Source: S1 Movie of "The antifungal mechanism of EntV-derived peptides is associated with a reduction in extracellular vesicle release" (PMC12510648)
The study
EntV is a 68-amino-acid bacteriocin from the bacterium Enterococcus faecalis. Earlier work showed that it reduces adhesion and biofilm formation by the fungus Candida albicans without killing it or stopping its growth. The authors use microscopy, transcriptomics and genetics to ask how EntV and shorter peptides made from it act.

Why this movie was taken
Still images of fixed cells cannot show how the peptide behaves over time, so live cells were filmed. C. albicans strain SC5314 expressing adh1-mCherry (red) was labelled with 1 µM full-length EntV68 tagged with the dye FITC (green shows the peptide). The fluorescence is overlaid on what appears to be a grey transmitted-light image. The caption says hyphae; the field shows both elongated and rounder cells. It is a single panel of 106 frames, taken on an Olympus IX-83 microscope. Frame interval, total duration and scale are not given, and no clock or scale bar is visible.

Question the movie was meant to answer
Where is the labelled peptide found in relation to the fungal cells, and does its distribution change over time?

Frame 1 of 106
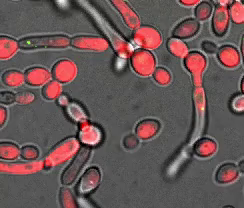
Candida albicans grows here as budding yeast and as chains of elongated compartments, some hyphal and others constricted at their junctions like pseudohyphae. This switch in form normally helps the fungus adhere, invade and build biofilm. The adh1-mCherry reporter fills the cytoplasm of most cells, and the darker areas it leaves are probably vacuoles, which often occupy much of a subapical compartment. Reporter level varies from cell to cell, and the palest profiles may be highly vacuolated, weakly expressing, damaged or out of focus.

The experiment asks where EntV68-FITC goes: whether it stays on the wall, crosses the wall and membrane, or enters particular compartments. At this point the peptide sits in a few discrete spots rather than coating the cells. One bright punctum and several smaller ones lie within the outline of a mCherry-poor elongated compartment, and another overlaps mCherry in a filament below its round mother cell. Most neighbours show no clear peptide signal. Such puncta could be endocytic vesicles, but aggregates or patches on the wall above or below the focal plane would look similar. FITC also dims in acid, so peptide inside an acidic vacuole could be under-reported. Whether the spots move, and within what boundaries, should help separate these possibilities.

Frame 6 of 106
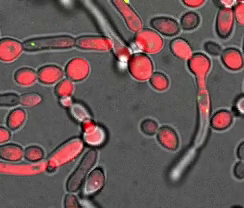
The EntV68-FITC puncta stay with their cells while loose neighbours move, so the peptide is held by the fungus rather than passing by in the medium. In the mCherry-poor compartment, the brightest punctum keeps its place near one septum, and the fainter ones keep the same spacing from it along one side of the cell. In the filament below the round mother cell, the original punctum also holds its position, and a second, weaker signal strengthens from barely visible beside a dark, probably vacuolar area. This fits peptide in or next to an organelle, but a wall patch or a focus change is still possible. A third elongated compartment, cut off by the edge of the field, now shows a brighter site than either.

Uptake or binding is very uneven: a peptide-bright cell passed through the edge of the field, while most yeasts remain without clear signal. That cell might be damaged and permeable, or simply heavily loaded.

The budded yeasts turn and drift, one across the filament. C. albicans is not motile, so flow or Brownian motion carries them. The filament shows no clear lengthening.

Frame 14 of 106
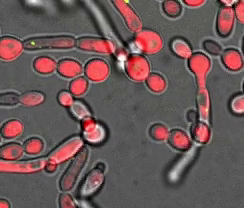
EntV68-FITC keeps the same few sites while the cells around it swing and tumble, so its distribution is stable over this interval. In the mCherry-poor compartment, the strongest punctum stays by the septum, and the fainter specks keep fixed distances from it along one side of the cell and toward the far end, flickering only in brightness. Anchored sites near the detection limit fit better than mobile carriers such as free endosomes. In the filament, the spot overlapping mCherry persists, while the signal beside the probable vacuole brightens past it by frame 10 and then fades, so it is not yet evidence of accumulation.

The yeast chain bends at one junction yet stays joined, as expected where daughters remain attached after septation. Drifting yeasts also gain and lose mCherry within a few frames, too fast and reversibly for new protein synthesis, so some of the cell-to-cell reporter variation is tilt and focal height. Growth continues meanwhile: the bud on the yeast crossing the filament enlarges, and so, apparently, does the small round cell at the branched chain's end, although that one is also coming into focus.

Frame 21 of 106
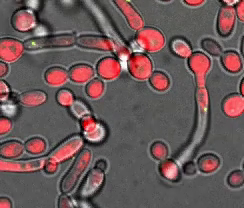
EntV68-FITC still holds its two main sites, so nothing suggests rapid redistribution or spread along the cells. The strongest punctum remains beside the septum in the mCherry-poor compartment, though its fainter companions are now hard to find, probably through focus. In the filament, the signal beside the probable vacuole is gone from view, which does not support lasting accumulation there. The other punctum persists near where the mCherry fades. A long stretch beyond it shows almost no reporter, through vacuolation, weak expression or the filament leaving the focal plane. A yeast covers the tip at the end of the interval, so tip growth cannot be judged.

A faint speck recurs at the edge of a branched filament's elongated compartment, where wall-bound peptide is as plausible as internal peptide.

The fungus is budding around these sites. A dark nub emerges by frames 19-21 at the septum of the first chain, just past the mCherry-poor compartment, and the drifting yeast's bud keeps enlarging. Neither carries visible peptide.

The yeast chain swings past the branched chain's round end cell and moves on without sticking. Weak adhesion would fit EntV's known effect, but there is no untreated comparison.

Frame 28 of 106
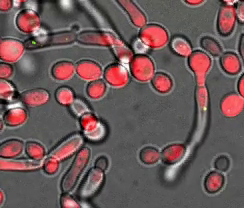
EntV68-FITC still holds its two main sites, so the peptide remains bound or confined rather than spreading through the cytoplasm. In the mCherry-poor compartment, the strongest punctum stays beside the septum, and a faint speck near the opposite end is visible again where one was seen in the first frames, at the same distance from the punctum. Its return to the same place favours an anchored site that drops in and out of view over a moving carrier. The filament's punctum also stays put.

The yeast pair swings off the filament's end and uncovers a blurred tip. The distal filament therefore leaves the focal plane, which explains at least part of its missing mCherry.

The first chain's side bud grows from a nub into a small round cell still attached at the septum, without visible peptide. A second yeast drifts away from the filament with its bud, which has been enlarging since the opening frames. That bud's mCherry comes and goes as the pair turns, so its pale frames reflect focus or tilt rather than lost contents. The yeast chain again passes the branched chain's round end cell and moves away.

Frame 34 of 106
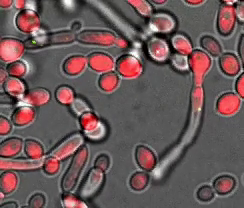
EntV68-FITC stays fixed to its host cells even when those cells are displaced. Late in the interval, the filament below the round mother cell swings sideways about its mother end, and its punctum moves with it, keeping the same place near the wall. The peptide is therefore in or on the filament, not stuck to the substrate, though this cannot separate a vesicle from a wall patch. In the mCherry-poor compartment, the septal punctum and the fainter speck toward the far end both hold position, which suggests anchoring more than free transport.

The swing coincides with a sudden shift of the nearby yeasts and the overlying filament, so flow or pushing probably caused it. That shift exposes a narrow, mCherry-filled projection, probably a daughter or a new compartment, at the chain's end.

The chain's side bud continues to enlarge and now stands clear of the septum on a narrow neck, still without visible peptide. The drifting yeast's bud, too, is approaching its mother's size. Growth therefore proceeds while the existing peptide sites stay where they are.

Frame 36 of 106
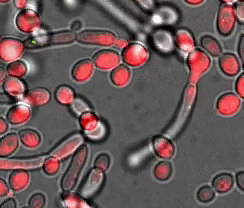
EntV68-FITC stays attached to the filament as it keeps swinging about its mother-cell end, which extends the earlier evidence that the peptide is held in or on the cell. The punctum travels with the filament and still marks where mCherry fades. It now sits nearer the midline than the side wall, so a fixed place near the wall no longer holds. A wall patch rolling with the filament could do this, as could a vesicle inside. Overlap with mCherry is unreliable during such motion if the channels were recorded one after the other.

The yeast pair crosses the filament in the opposite direction, so uniform flow alone does not explain the motion; pushing or local eddies probably contribute. Neighbouring yeasts lose visible mCherry as they blur, which points to focus, not death.

In the other chain, the septal punctum and fainter speck stay put. A blurred cell lies over part of the compartment between them, but no septum is visible there, so they probably mark two sites on one cell.

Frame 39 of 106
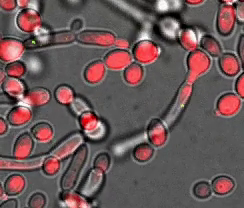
The swinging filament still carries EntV68-FITC at the same distance from its septum, so over this interval the peptide is not being transported along the cell. The punctum moves sideways with the compartment and stays at the end of the mCherry-filled zone, which now ends in a clear taper. That edge could be where cytoplasm meets a large vacuole, a plausible place for an endosome, but a wall patch or the filament tilting out of focus would fit too. The spot looks slightly brighter and broader in the last frame, a change too brief to count as accumulation.

The yeast pair now moves sideways with the filament while pivoting on it, which suggests shared flow or contact rather than proven adhesion. Meanwhile the four-cell yeast cluster moves the opposite way as a unit, so its cells remain attached, and fully exposes the narrow, mCherry-filled compartment at the other chain's end. That chain barely moves, and both its peptide sites persist.

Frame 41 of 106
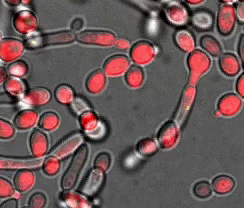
The filament keeps EntV68-FITC at the same distance from its septum through another sideways swing about the mother cell, so the peptide still shows no net transport along the compartment. mCherry now reaches around the punctum and fades less sharply beyond it. The tapered edge I treated as a possible cytoplasm-vacuole boundary was therefore at least partly tilt or focus, which weakens the idea that the peptide sits at such a boundary. Peptide inside the cytoplasm or on the overlying wall remains possible.

The yeast pair slides along the still filament before the filament swings, so the two were not firmly attached. The four-cell cluster backs away and returns within two frames, reaching the narrow compartment's end, which suggests reversing flow or jostling.

In the other chain, a blurred cell drifts over the septal punctum, which looks paler but keeps its place; the overlap makes its brightness unreliable, so it is not evidence of peptide loss.

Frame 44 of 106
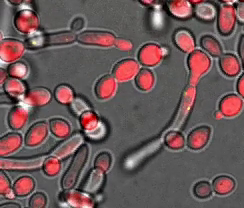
EntV68-FITC marks a second site in the filament again, closer to the mother-end septum and against the opposite side wall. It is barely detectable at first, then strengthens over the last two frames, while the original punctum keeps its place. It lies on the same side of the cell, and as far from the original punctum, as the intermittent signal of the first frames, with the same dark, probably vacuolar area between. The simplest reading is an anchored site that has rolled or come back into view, rather than new binding. It must persist before it counts as stable.

In the other chain, the blurred cell still overlies the septal punctum, which looks pale and whitish but keeps its place; its FITC is only partly recovered, so peptide loss is neither shown nor excluded. The four-cell cluster moves away from the narrow compartment still joined together, without sticking to it. The yeast pair briefly clears the filament and drifts back, revealing a continuous but defocused distal compartment, so its mCherry level cannot be judged.

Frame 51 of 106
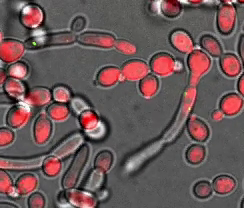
EntV68-FITC now holds two sites in the filament: the second one persists through every frame while the original stays put. It has thus lasted long enough to count as a stable signal, though not as progressive accumulation, because it fluctuates without a clear trend. The two spots lie toward opposite side walls, at either end of a rounded, mCherry-poor area that is probably a vacuole. Endosomes docked near it would fit, but so would two wall patches, and the peptide does not fill the area itself. Acid quenching could hide some there.

In the other chain, the blurred overlying cell shifts away at frame 51 and the septal punctum again shows strong FITC. Its paleness therefore came from that cell, not from peptide loss.

The yeast pair clears the filament, pivots and touches it again without staying attached. New daughters form meanwhile: small buds emerge on several cells of the four-cell cluster and on the free pole of one cell of the pair. The first chain's side bud and narrow end compartment are both larger than before. None of this new growth carries visible peptide.

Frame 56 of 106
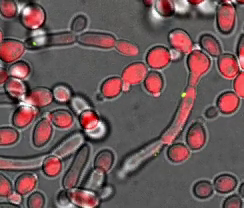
The filament tips or rolls, showing that EntV68-FITC is spread over more sites than one focal level reveals. Between frames 53 and 54, the original punctum disappears and the one near the mother-end septum brightens at the cell's edge, while mCherry comes into view as far as the next septum. These abrupt, joint changes fit reorientation better than peptide release, transport or new uptake. Other cells keep their focus, so a whole-field refocus is unlikely.

The stretch that looked reporter-poor therefore contains mCherry-bearing cytoplasm, so vacuolation or weak expression no longer needs to explain it. The bright punctum straddles the side outline, beyond most of the mCherry, which favours peptide at the wall or cell surface over an endosome docked at the probable vacuole. A vesicle just beneath the wall remains possible.

By frame 56, faint specks also appear along the edge of the distal compartment, not yet shown to persist. A small nub also becomes visible beyond the distal compartment's rounded end. It may be a terminal bud, but the tilt itself could have revealed it. In the other chain, the septal punctum stays put.

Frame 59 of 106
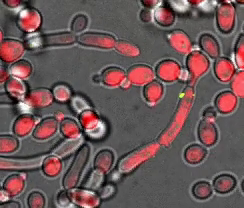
EntV68-FITC now marks opposite sides of the filament at the same level, just past the mother-end septum. The bright punctum still straddles one side outline and looks elongated, perhaps as two touching spots, while a faint speck appears on the opposite edge at frame 57 and stays. This favours patches on or just under the wall, perhaps parts of a broken collar near the septum, though separate cortical vesicles are possible. The mCherry sits slightly askew within the outline, so the gap between cytoplasm and punctum is weaker evidence for a surface location than I implied.

The distal compartment levels into focus and shows mCherry along most of its length, confirming that it has intact, reporter-filled cytoplasm. The specks along its edge fall to the limit of detection, which may again be orientation. Its rounded end now separates from a small blurred knob just beyond it, in line with the filament and probably a terminal bud. A tiny bump is also just visible beside the distal septum.

In the other chain, the septal punctum pales in the last frame beneath the drifting cell, as it did before, so peptide loss is unproven.

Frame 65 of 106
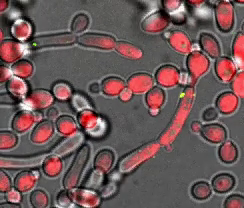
EntV68-FITC stays at both sites just past the filament's mother-end septum. The elongated bright patch and the small speck opposite it persist in every frame, with no filling-in between them and no spread along the cell. Stable local binding at or just under the wall fits better than free transport, though tethered cortical vesicles remain possible.

Faint specks return along the edges of the distal compartment, clearest at frames 60, 61 and 65, and may be weak, sparse peptide sites near the detection limit. In the other chain, the septal punctum brightens again as the overlying cell shifts off it, so its paling was not peptide loss.

The filament appears to be budding at two places. The tiny bump beside its distal septum enlarges gradually over these frames and contains mCherry by frame 65, and the knob beyond its rounded tip also looks larger. Gradual enlargement favours growth, although tilt may contribute. Buds on the yeast cluster enlarge too. The budded yeast pair pivots, brings a bud against the filament at frames 63-64, then moves away without sticking.

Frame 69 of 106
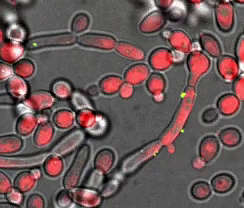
EntV68-FITC appears at a new edge site on the filament: a compact punctum that is absent through frame 68 and present at frame 69, toward the distal septum on the side opposite the bright patch. The bright patch is unchanged, but other sites change together around this time. From frame 66 a speck on the distal compartment's edge strengthens, with a fainter one opposite, while the speck facing the bright patch fades. This exchange between sites favours a slight roll or tilt bringing another part of the surface into view. The abrupt, one-frame arrival still allows peptide or a small aggregate to have landed on the wall, and one frame cannot show stable binding. The outer part of the distal compartment loses mCherry at frame 66, which also fits reorientation.

The bump by the distal septum becomes suddenly clearer at the same frame and then keeps enlarging. It is now a rounded, mCherry-filled outgrowth about half as wide as the filament, consistent with a lateral bud or young branch. The yeast pair brings its bud close to this side of the filament at frame 66 and moves away; no peptide is visible on that bud.

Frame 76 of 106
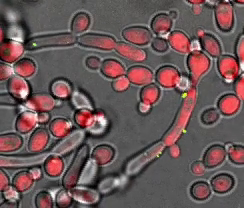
The filament is growing a lateral bud or branch without spreading EntV68-FITC onto it. The outgrowth beside the distal septum enlarges steadily through frames 69-76, from a small knob to a clear oval filled with mCherry, which favours growth over tilt. Another small bud enlarges near the round mother cell. This fits earlier work in which EntV left C. albicans growth unaffected in shaken culture (PMC9562342).

The edge punctum that appeared at frame 69 persists in every later frame and shifts slightly with the filament, so it is stably held at or near the wall. How it arrived is still unresolved. The distal compartment keeps its edge specks, while the faint one opposite the bright patch is lost from view, perhaps through focus.

The yeast cluster swings its pale end cell against the bright patch by frame 75. The patch stays on the filament, with no visible transfer to that cell.

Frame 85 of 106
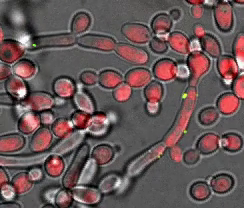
The fungus keeps growing while EntV68-FITC remains at its established sites. The filament's lateral outgrowth lengthens gradually and fills with mCherry. The bud beside the round mother cell also enlarges, and a small bud becomes visible on a yeast near the branched filament. The new growth shows no detectable peptide, so older surfaces may hold more binding sites, or little free peptide may remain; peptide below detection is also possible.

The bright patch just past the mother-end septum, the opposite-edge punctum near the distal septum and the distal compartment's specks persist without spreading. The speck opposite the bright patch is again clear by frame 85, so its earlier disappearance was probably focus or weak signal, not release. Its return supports a stable discontinuous site at or just under the wall, although tethered cortical vesicles remain possible.

The cluster's pale cell swings clear of the bright patch, leaving the peptide on the filament. The other chain's septal punctum also holds its place.

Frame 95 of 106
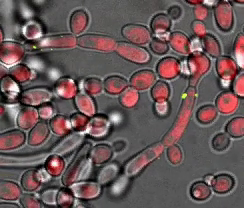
The first chain's compartment levels into focus and shows EntV68-FITC along its edges rather than through its cytoplasm. mCherry fills in from frame 90 to 95 and also brightens next door, so my "mCherry-poor" label largely reflected focus or tilt. As it does, faint specks return along one side wall by frame 92, at the same distances from the septal punctum as in the opening frames, and another shows on the opposite wall at 93. These sites have thus kept their places across most of the movie. Sparse peptide at or just under the wall fits better than the free endosomes I proposed early on.

In the filament, the bright patch stays and the speck opposite it strengthens. The edge punctum seen since frame 69 and the distal compartment's specks fade together, mostly by frame 90, the punctum to a faint trace. As they fade, the distal compartment regains mCherry. The opposite changes suggest roll or tilt more than release or bleaching.

mCherry is also dimming across the field, probably through bleaching. The filament's outgrowth is now a plump oval, pinched at its base, more like a bud than a hyphal branch. Other buds enlarge too, still without detectable peptide.

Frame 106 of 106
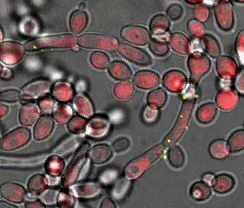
EntV68-FITC shows up at several more sites when the filament rolls or tilts again, so single focal levels have been showing only part of its distribution. Between frames 99 and 101, specks appear along the middle compartment and on both sides of the distal septum, just as the lateral bud abruptly loses mCherry and the distal compartment's reporter pattern changes. That joint change favours reorientation over sudden uptake. By frame 102 one speck lies on the same side as the faded frame 69 punctum but somewhat nearer the mother end, so the two cannot be matched.

The sites then persist. The group beside the bud's base gains a spot by frame 103, through further roll or local binding. Some specks overlie mCherry, but patches on the near wall would look the same, so internal vesicles are not excluded. The paired sites at the mother-end septum remain.

In the first chain, the septal punctum stays, weaker, and its faint side-wall specks keep their places. Its side cell forms a small apical bud, and a tiny outgrowth appears near the septum below. Buds still show no clear peptide, so growth continues beside discrete, mostly peripheral peptide.

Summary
EntV68-FITC binds a minority of *Candida albicans* cells at discrete, stable sites while the fungus keeps growing. At frame 1 the peptide already marks a few spots, mainly on elongated compartments, and most yeasts show none. The spots travel with their cells through the swings of frames 34-44 and do not spread along them. In the first chain, faint side-wall specks seen at frame 1 are back at the same distances from the septal punctum at frames 92-106. A filament site seen in frames 1-16 probably returns at frame 44. When the filament reorients (frames 53-54, 66-70, 84-94 and 99-103), some sites appear as others fade, so much of the change is in what the focal plane shows. Growth runs throughout: yeast buds enlarge from the opening frames, the first chain's side bud emerges by frames 19-21 and itself buds by about frame 101, and the filament buds at its tip and distal septum from about frames 57-59. Daughters carry no clear peptide. With no frame interval given, rates are unknown, though one daughter's growth and rebudding probably takes an hour or more.

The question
The movie answers this partly. EntV68-FITC lies in discrete puncta on the fungal cells, mostly at or just under the wall of elongated compartments (frames 69, 95 and 106), with no visible filling of the cytoplasm. The companion movie of labelled yeast also shows persistent puncta, many just outside the mCherry-filled cytoplasm, and earlier work mentions preliminary evidence for cell-surface binding (PMC9562342). Individual sites are largely stable, and although the filament shows more of them later, reorientation explains much of this increase. The speck opposite the bright patch strengthens from frame 85 to 106, and slow binding or local clustering could add to that. Some spots overlie mCherry, and single focal levels cannot separate near-wall patches from vesicles. Internalization is therefore neither shown nor excluded, and acid could hide vacuolar FITC. Few cells carry signal, so these patterns may not be general.

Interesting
1. Peptide often sits near septa (frames 59, 69 and 106). Septal wall, scar or membrane domains could offer binding sites. Confidence is low to moderate, because other spots lie mid-compartment. Z-stacks with chitin and septin markers, plus a scrambled FITC-peptide control, would test this.

2. Buds enlarge without detectable peptide, even beside heavily marked wall (frames 21-106). Either new wall lacks binding sites or little free peptide remains. The absence of detectable signal is fairly clear, but the cause is not. Adding a second, differently labelled dose late, with pulse-labelled wall, would distinguish these.

3. Elongated cells produce mostly oval, yeast-like daughters, at the chain's side and at the filament's septum (frames 19-106). This could be ordinary lateral yeast formation from subapical compartments (PMC8139900), the culture conditions or an EntV effect on morphogenesis. The shapes are clear, but a link to EntV is a guess. Matched untreated time-lapses, scored for daughter shape with a hyphal-gene reporter, would test it.

